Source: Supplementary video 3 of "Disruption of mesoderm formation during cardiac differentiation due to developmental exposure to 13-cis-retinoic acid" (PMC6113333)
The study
The authors use human pluripotent stem cells (the C15 induced pluripotent line and the H1 embryonic line) to test how the acne drug isotretinoin (INN, 13-cis-retinoic acid) affects early development in a dish, by adding it before or during differentiation towards heart muscle cells.

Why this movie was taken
It belongs to the pre-exposure test. C15-hiPSCs were exposed to 25 nM INN while undifferentiated; the drug was removed when differentiation began, and the cells were taken through a monolayer cardiomyocyte differentiation protocol. Videos 1 and 2 show the C15 and H1 cultures without the drug; video 4 is the H1 counterpart of this one. Single panel, greyscale transmitted light, no fluorescent marker. The black side bars, white round button and arrow icon look like a camera-app screen, not part of the sample. The rounded outlined structures are not named in the paper. Day of filming, frame interval and scale are not given.

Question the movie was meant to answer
What do cells derived from drug-pre-exposed stem cells look like and how do they behave after the differentiation protocol?

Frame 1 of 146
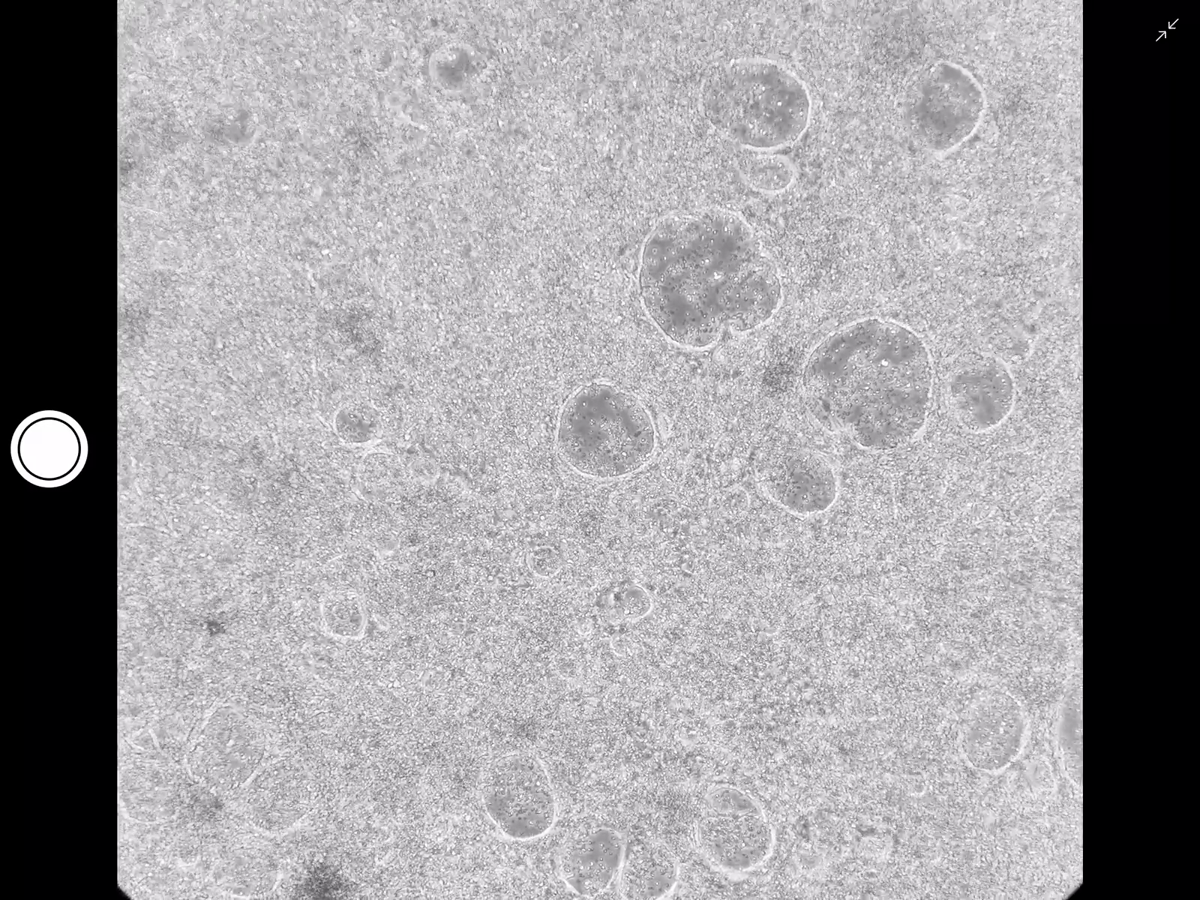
The culture is a dense sheet of cells descended from C15 stem cells that met isotretinoin only while undifferentiated. Isotretinoin can isomerise to all-trans retinoic acid, which acts through nuclear retinoic acid receptors to change transcription. The experiment asks whether that early exposure leaves a lasting bias, so that cells later answer mesoderm and heart cues differently even though the drug is gone. When such protocols succeed, cardiomyocytes typically build sarcomeres and couple through gap junctions; spontaneous action potentials then release calcium, and patches of the sheet pull together rhythmically. The movie therefore tests both form and beating.

At this moment the cells fill almost the whole field as a tightly packed layer, so the population survived and grew to confluence. Within it the tissue has formed many separate rounded compartments, some lobed, with sharp refractile borders and smoother, darker interiors dotted with granules. These are probably fluid-filled domes or cysts: in other epithelia, tight-junctioned cells pump ions and water beneath themselves and lift off the dish. That would suggest some cells are epithelial rather than cardiac, but gaps or thin areas in the sheet could look similar, and no marker identifies lineage. Whether anything contracts cannot be judged from one frame.

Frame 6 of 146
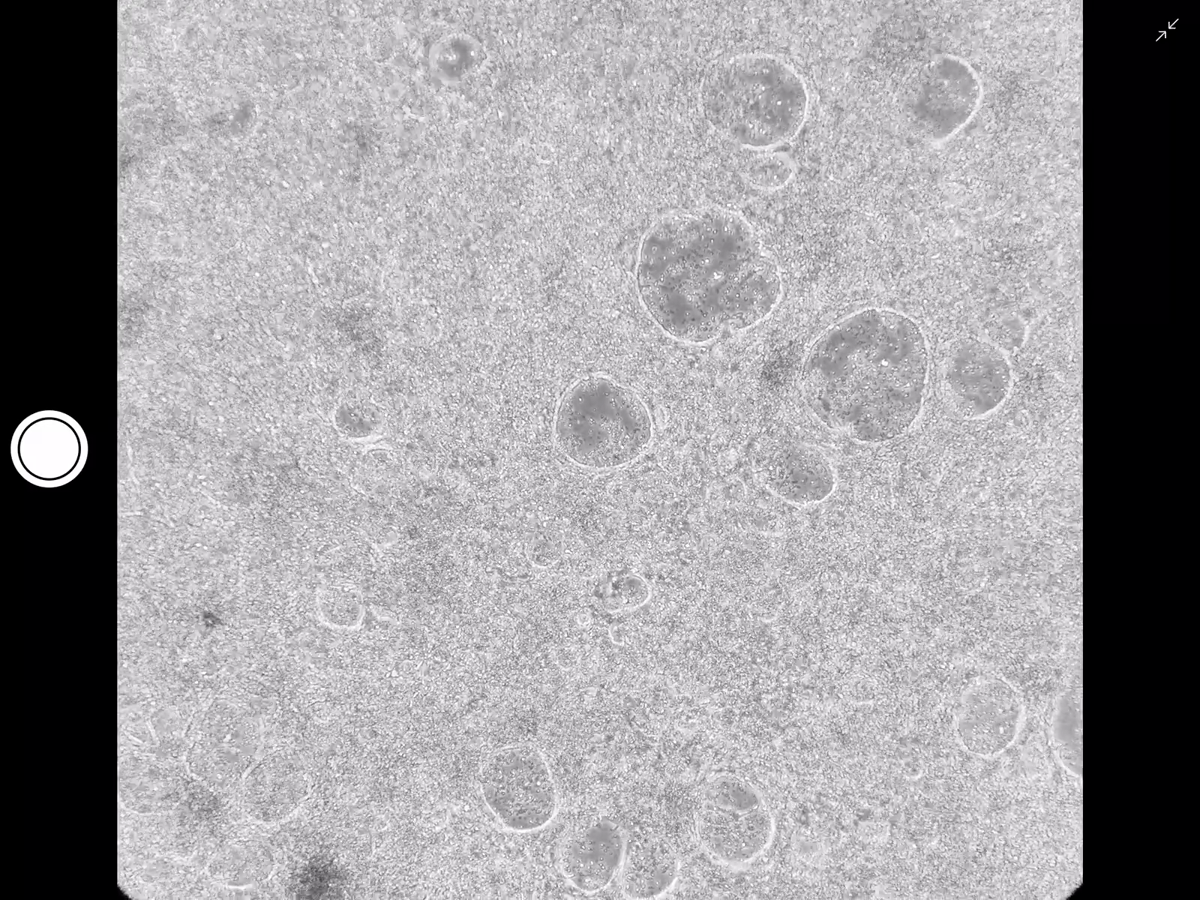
The sheet is starting to move over its dish, the first hint of contractile cells here. Compartment walls and the packed cells between them shift together toward the large lobed compartment, while the granules inside the larger compartments stay exactly where they were. A drifting dish or camera would have carried those granules along, so the tissue itself is sliding over something fixed, most likely the dish floor seen through gaps or thin, clear parts of the sheet.

The shift is uneven. The far end and the flank beside the large round compartment travel furthest, the lobed compartment and the one directly beyond it least, so the tissue between is squeezed along one axis. The lobed, middle round and small neighbouring compartments shorten slightly, while the large round one does not.

If cardiomyocytes are responsible, their actin and myosin would be shortening and dragging passive neighbours through cell junctions and shared matrix. One stroke could also come from contractile non-cardiac cells; recoil followed by repetition would support beating. The walls stay intact, as attached parts of the sheet would.

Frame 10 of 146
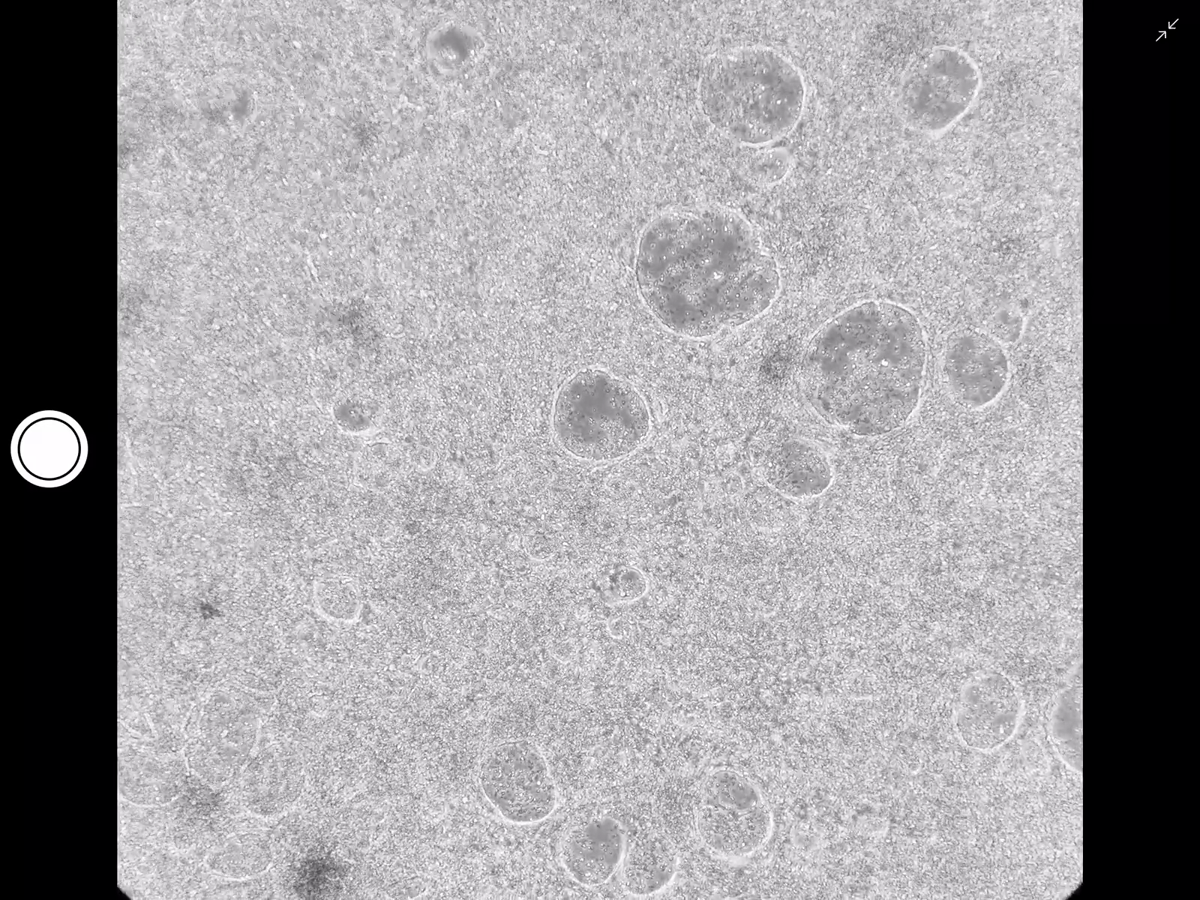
The sheet keeps sliding the same way and has not recoiled, so this is still a single stroke rather than a beat. A contracting cardiomyocyte patch should relax as calcium is pumped back into stores, letting its neighbours spring back, and that has not happened yet.

The stroke is now passing along the tissue. The far end, which led, slows almost to a stop, while the tissue beyond the large lobed compartment speeds up and covers as much ground or more. The lobed compartment goes on shortening as its far wall advances, but the middle round and small ones are no longer being squeezed and simply travel. The order suggests that activation, or the pull it causes, starts toward the far end and reaches the other side later.

Granules inside the compartments still do not move as the walls slide past them, so the dish and camera are steady and drift cannot explain the stroke. The main compartments neither collapse nor fuse.

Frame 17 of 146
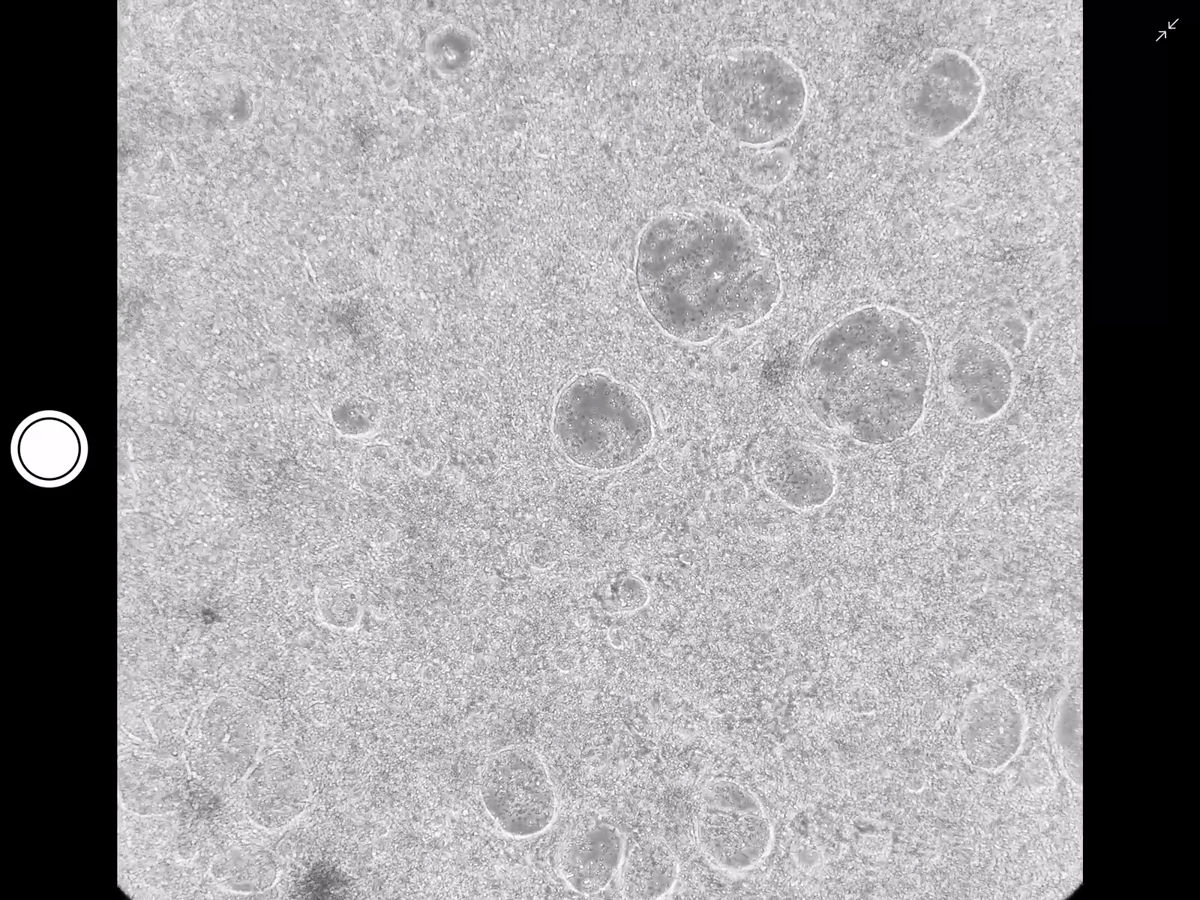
The sheet reverses, the first recoil and what a beating tissue should do after its first stroke. The far end turns within a frame or two, the middle just after, and both then head away from the large lobed compartment with gathering speed. Tissue beyond the lobed compartment is still completing the first stroke when the far end turns, then follows, so from start to finish of the interval it has gained little ground. With one end leading and the other lagging, the sheet between them is stretched along one axis.

The lobed, middle round and small neighbouring compartments lengthen because their far walls advance more than their near ones, undoing the earlier squeeze. Shortening actin and myosin toward the far end could be pulling their rims along, or the tissue could be springing back after the first stroke.

The granules inside the compartments again stay put, so neither tilting nor drift can mimic this. Repetition is still needed, because one stroke and its recoil do not establish a pacemaker.

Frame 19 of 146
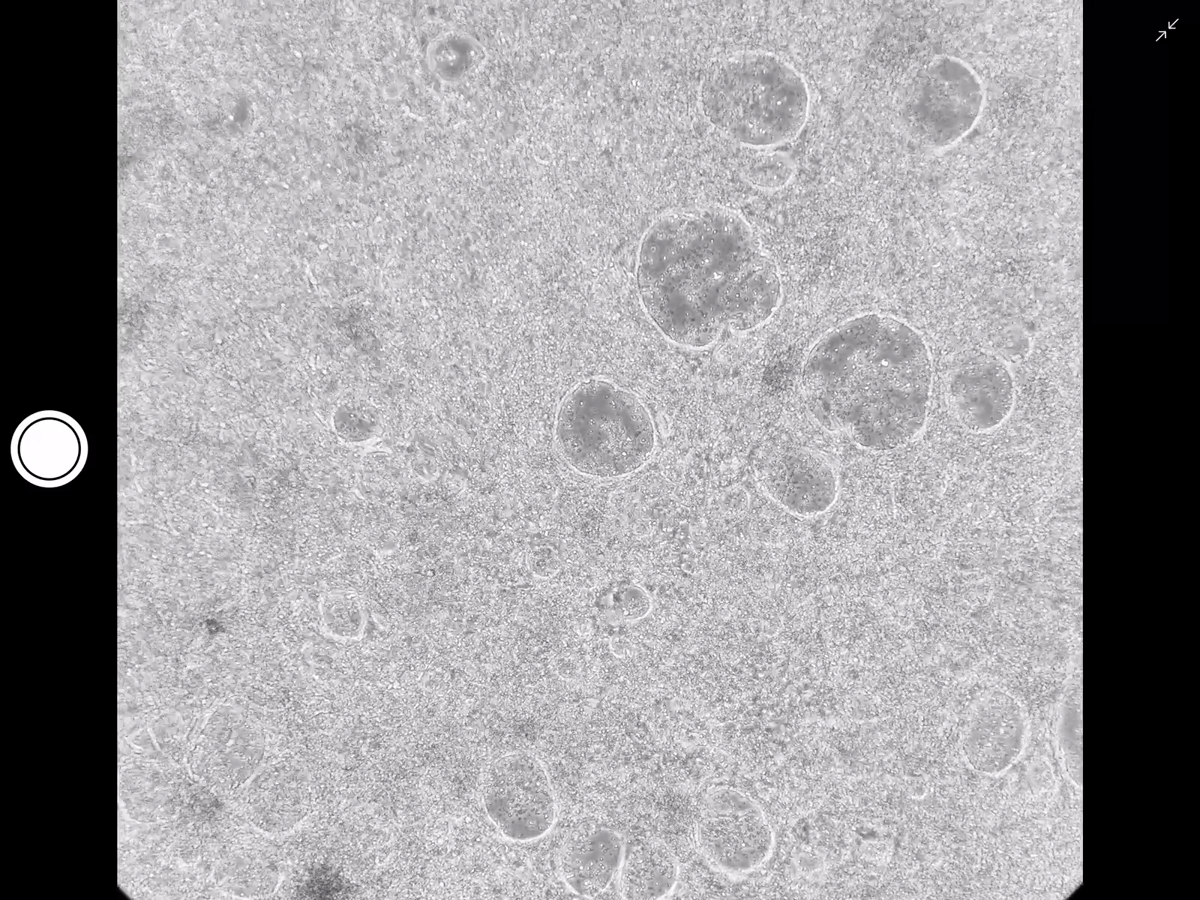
The outward stroke is handing over along the sheet. The far end, which led, slows nearly to a stop, while the middle keeps moving and the tissue beyond the lobed compartment now follows at a similar or somewhat lower speed. The middle is therefore pressing toward the far end as the stretch ahead of it is used up. The lobed compartment advances least but still follows, and reaches nearly its greatest length.

The first stroke ended in the same order, with the far end stopping before the region beyond. A repeated lag of a few frames suits contraction or relaxation sweeping through coupled cardiomyocytes from the far end, or tension passing gradually through soft tissue; nothing here separates the two.

The middle round and small neighbouring compartments stay at their stretched length and the large round one shortens only slightly as its near wall catches up. Their walls remain intact, and the granules within them do not move.

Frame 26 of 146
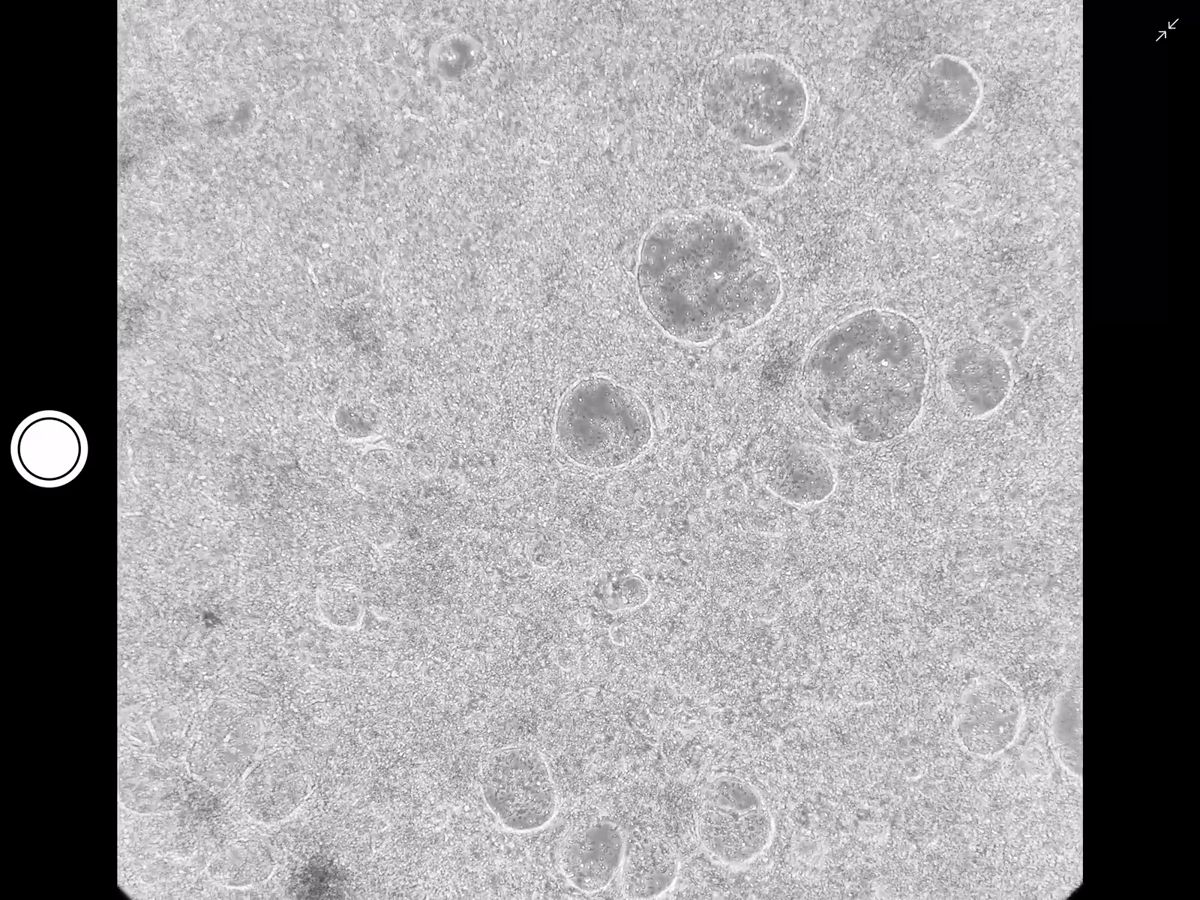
The sheet turns back toward the large lobed compartment, so the cycle is starting again and beating becomes the likely explanation. The far end turns first, the middle a frame or so later, and both then move steadily. Tissue beyond the lobed compartment is still finishing its outward move when the others turn, then comes round too, so over the whole interval it ends almost where it began. The culture between is being compressed along the axis on which it had just been stretched.

The lobed, middle round and small neighbouring compartments shorten because their far walls advance more than their near ones, repeating the squeeze of the first stroke.

Coupled cardiomyocytes, shortening as calcium rises and relaxing as it is pumped away, would explain the alternation. Which stroke is active shortening and which is elastic return is unclear, because the compartments may be stretched and squeezed passively. Further equal cycles would show a regular rhythm.

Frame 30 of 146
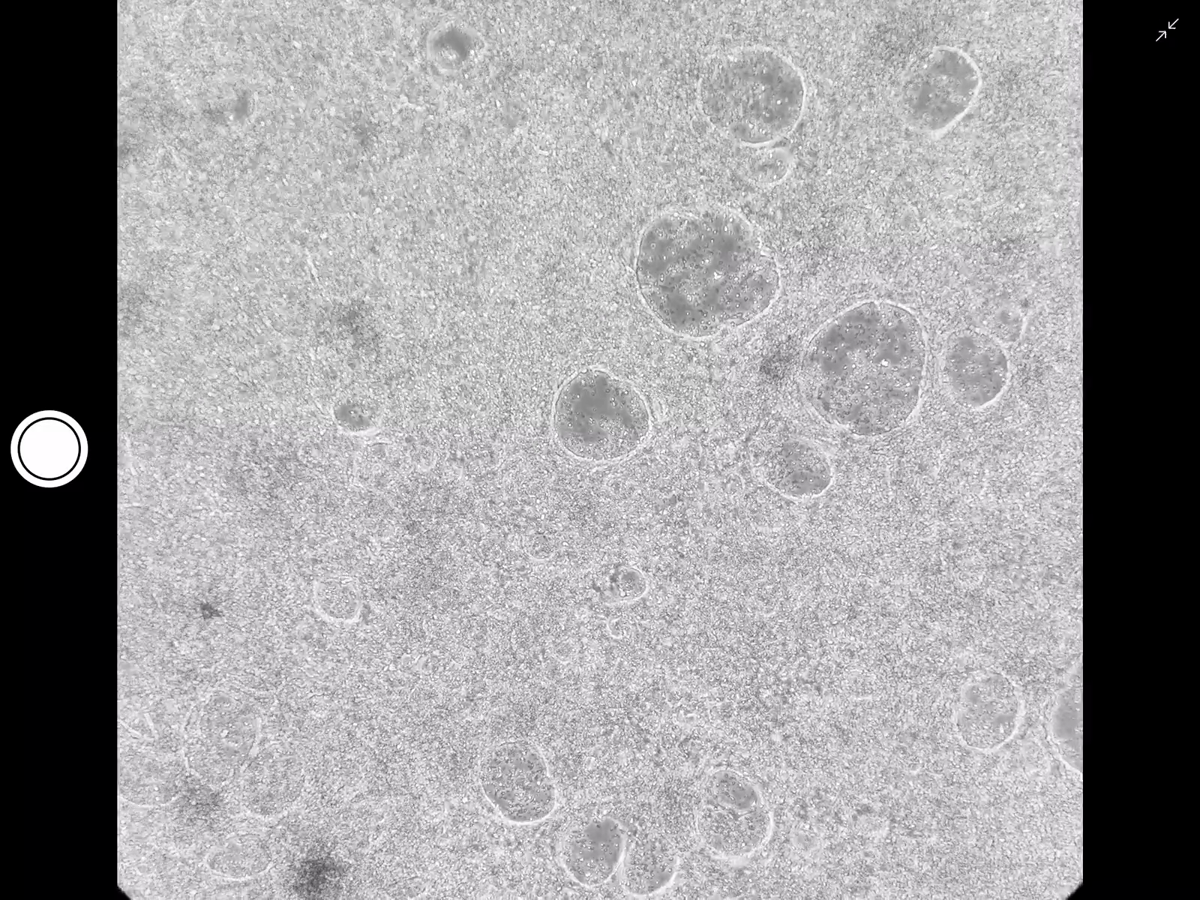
The stroke toward the lobed side continues and has now swept into the far side of the large lobed compartment, where the tissue moves as fast as or faster than the middle. The far end meanwhile slows toward its stop. What began as a squeeze between a leading and a lagging region has become travel shared by the whole sheet.

The lobed compartment still shortens slightly as its far wall advances, whereas its round neighbour beyond lengthens because its outer wall is being drawn on ahead. The middle round and small compartments hardly change length.

The first stroke passed along the tissue in the same order. Coupled cardiomyocytes shortening or relaxing one after another could produce that, as could tension spreading through junctions and matrix. Drift of the dish is not part of it, because granules inside the compartments keep their places while the walls slide over them. The tissue has not yet turned, so the second cycle is incomplete, and the intact walls suggest passive deformation rather than emptying.

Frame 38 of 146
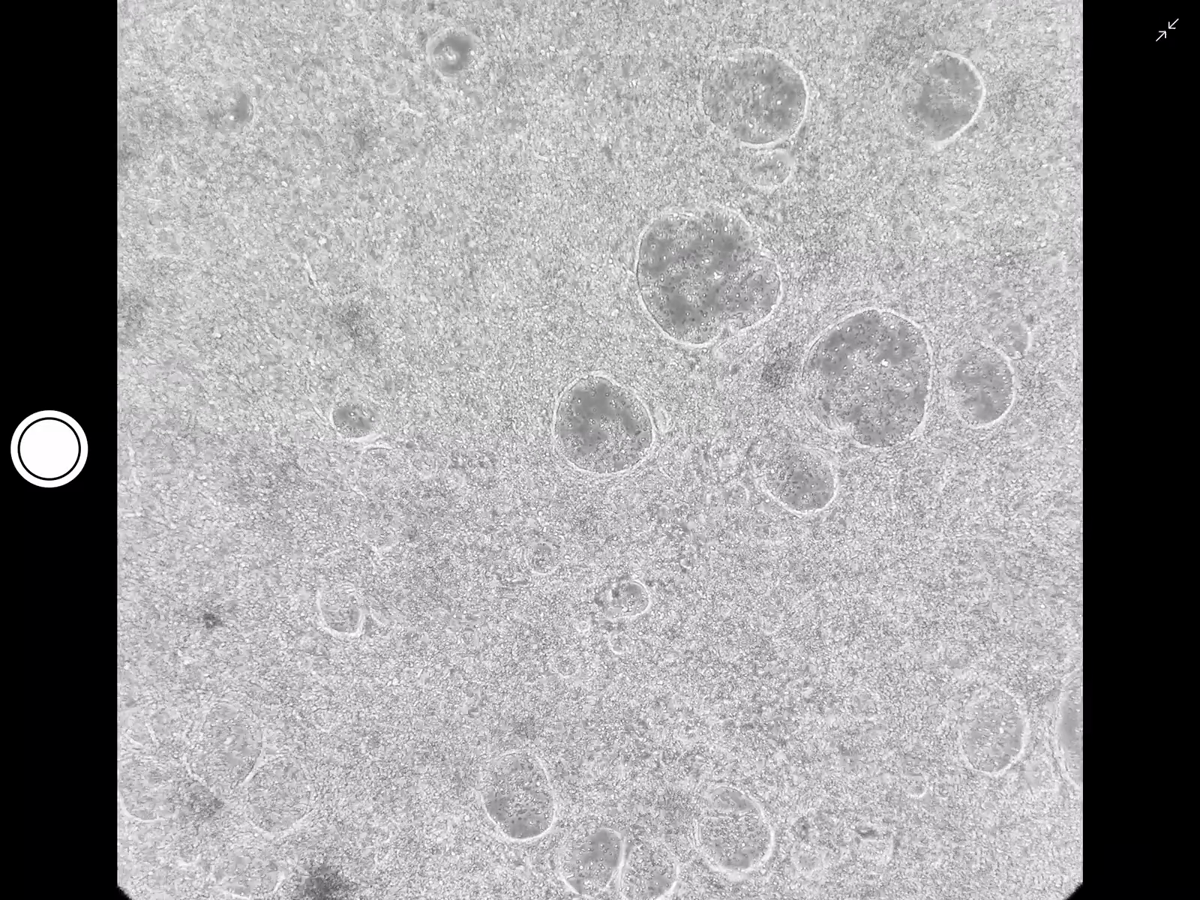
The sheet reverses again and makes its second outward stroke, which strengthens the case for rhythmic contraction. The far end turns first, and most tissue then heads away from the large lobed compartment with growing speed. The compartment directly beyond the lobed one hardly changes position overall, because it is still completing the previous stroke when the far end is already moving out. The culture is thereby stretched along the axis on which it was just compressed.

The lobed, middle round and small neighbouring compartments all lengthen as their far walls advance more than their near ones, as expected of compliant, intact structures pulled by the tissue around them.

At its fastest this outward stroke covers nearly twice as much ground per frame as the strokes toward the lobed side. Isolated stem-cell-derived cardiomyocytes usually shorten faster than they relax (PMC3984432), so the outward stroke may be the active one, although elastic recoil could also be fast. The fixed granules rule out rocking of dish or camera. Rhythm alone would not identify the cells.

